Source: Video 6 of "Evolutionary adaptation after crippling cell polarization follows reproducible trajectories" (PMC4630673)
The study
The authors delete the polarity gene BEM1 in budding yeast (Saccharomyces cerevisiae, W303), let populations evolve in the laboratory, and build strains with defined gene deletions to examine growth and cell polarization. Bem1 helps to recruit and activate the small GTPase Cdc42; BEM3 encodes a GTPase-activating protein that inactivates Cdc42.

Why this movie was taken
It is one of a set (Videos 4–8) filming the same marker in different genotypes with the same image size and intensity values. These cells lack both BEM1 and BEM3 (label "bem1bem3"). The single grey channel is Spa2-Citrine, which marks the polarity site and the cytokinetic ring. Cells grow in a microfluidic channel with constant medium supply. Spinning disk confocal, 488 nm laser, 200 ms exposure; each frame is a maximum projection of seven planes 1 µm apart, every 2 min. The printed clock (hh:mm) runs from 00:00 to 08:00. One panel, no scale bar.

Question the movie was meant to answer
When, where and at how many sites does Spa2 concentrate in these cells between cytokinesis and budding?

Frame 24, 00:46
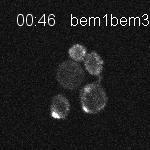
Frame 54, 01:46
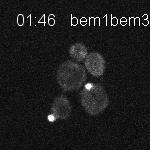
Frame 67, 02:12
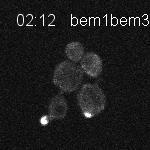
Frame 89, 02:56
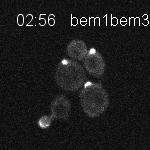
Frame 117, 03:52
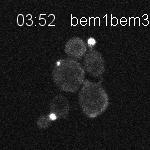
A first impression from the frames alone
Spa2 alternates between two fixed opposite poles, reversing every 6-10 minutes or so. Seen: for over an hour one pole brightens as the other fades, and Spa2 returns to the same two places instead of wandering. Established: polarity clusters compete for limited components, and delayed negative feedback can make clusters oscillate. Bem1 is reported to promote the inhibitory phosphorylation of Cdc24, so oscillation without Bem1 is not simply expected from that route. Inference: either a Bem1-independent brake acts here or noise switches two equal, weakly reinforced sites. The alternation stops later while both regions still light up, so the coupling between the sites seems to change.

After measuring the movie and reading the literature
Yeast growth marker trades between two poles
In one mutant yeast cell out of 13 measured, the marker of the growth site repeatedly left one end of the cell and reappeared at the other, the two ends trading places for about an hour, but a regular clock could not be shown.

Two limits come first. The alternation was found in 1 of 13 cells measured, and a regular period was not shown (p = 0.14 against correlated noise). Tests that would separate a clock from noise (many cells, single planes, a Cdc42-GTP reporter) cannot be run on this file.

A budding yeast cell normally gathers its polarity machinery at one place and buds there. In this movie a large cell lacking Bem1 and Bem3 cannot settle. Spa2, the marker of the polarity site, collects at the pole facing its neighbour, leaves, appears near the opposite pole, and returns to the first place. In the first reader's window the lower pole takes over five times, once for a single frame.

This exchange is real. The rim kymograph shows two fixed sites. Their intensities oppose each other, r = -0.79 in frames 54-89, where shifted traces give 0.02 +/- 0.21. Variance of the sum is 28% of that for independent patches, flattered by clipped pixels. Neighbours' brightness, sharpness and image shift do not follow the pole ratio; tilt of this one cell cannot be excluded. Six of nine runs last 6-10 min, but earlier the upper pole holds 20 and 26 min. The lower pole fades after frame 93; the upper site then trades with right-side sites until about frame 137, and afterwards is stable on a small protrusion.

Competition between weak sites, with noise choosing the winner, explains this best. That cause is inferred. Against it, the cytoplasm does not brighten when the spots' sum falls (rho 0.01), and side-lag correlations hint at delayed inhibition. The round mother in the same movie shows exclusive sites in frames 84-140 (r = -0.85) but not significantly between its right and bottom sites later (r = -0.29, p = 0.135). No clear repeat was found in Videos 4, 5, 7 and 8; tracking was imperfect, so this is weak evidence of absence.

The source paper points out 'two competing spots' in this video and Figure 4C counts spots over time, without traces, reversals or positions. The nearest paper opened, PMC4728132, describes competing clusters in cells with Bem1, and cites clusters that oscillate or vanish and re-form elsewhere. A model of bem1 bem3 cells does not describe two-pole switching in the passages read. What remains new is small: repeated return between the same two poles, without Bem1 and Bem3, in one cell.

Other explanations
1) Delayed negative feedback independent of Bem1 (remaining GAPs, septins, Cdc24 phosphorylation) driving a true two-pole oscillator. For: repeated reversals, spectral peak near 15 min, side-lag structure. Against: p = 0.14 against AR(1), dwell 2-26 min, 1 of 13 cells. The deciding tests (many cells, Cdc42-GTP reporter, non-phosphorylatable Cdc24) cannot be run here. About 28%. 
2) Independent flickering patches. Against: anticorrelation outside the shift null, reduced variance of the sum. About 3%. 
3) Focus drift, tilt or registration artefact. Against: neighbours, sharpness and shifts do not follow the pole ratio. Tilt of this cell alone needs single planes, which the file lacks. About 5%. 
4) Upper spot belongs to the neighbouring mother. Against: in frames 31-54 it sits inside the lower cell's rim and later on that cell's own protrusion. About 4%. 
5) Exchange at the Spa2/actin level without matching Cdc42 exchange: not separable here; compatible with the best explanation.

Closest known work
Nearest: PMC4728132 (opened at passages): competition between Bem1/Cdc42 clusters, Spa2 leaving the losing cluster, and, citing Howell 2012, clusters that oscillate or disappear 'leading to polarization elsewhere' through Cdc24 phosphorylation. Differs: cells with BEM1; no repeated return between two poles in the passages read. Left as new: repeated returns between the same two near-opposite poles, without Bem1 and Bem3, in one cell. 
PMC4630673 (source, opened): same movie, 'competing spots', counts only. 
PMC10579396 (opened at passages): GAP-saturation model for bem1 bem3 polarization; mentions Cdc42 oscillations in S. pombe and indirectly in budding yeast mutants; no two-pole switching in passages read. 
PMC3730058 (opened at passages): cites in-place oscillations and travelling waves of Cdc42 in rsr1 cells. 
PMC5536948 (opened at passages): transient early-G1 puncta; cites oscillatory accumulation. 
PMC11259211, PMC7464287 (not opened, abstracts only): S. pombe Cdc42 cycles at growing ends. Howell 2012, Ozbudak 2005 and Kuo 2014 were not opened; known here only as cited.

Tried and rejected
Periodicity against AR(1) surrogates: not significant, p = 0.14. Cytoplasm as a mirror of the spots' sum: no correlation. Focus, neighbour brightness and registration as cause: no correlation. Right versus bottom site of the round mother, frames 139-200: not significant. Automatic A-B-A counter: 11 returns in the known cell (it also counts frames 1-30); its non-zero counts elsewhere (main_mother 9, other4_right 6, other5_mother 2, other7_right 2, other4_mother 1, other5_lowerright 1, other7_left 1; 0 in the rest) were not used as repeats, because neighbours' spots enter the rim and tracks wander (other4_mother and other4_right end at the same place), nor as proof of absence. First reader's 'alternation stops while both regions still light up': the lower pole is mostly dark after frame 93. Not run or not possible: single planes, Cdc42-GTP, many cells, kymographs for Video 8.

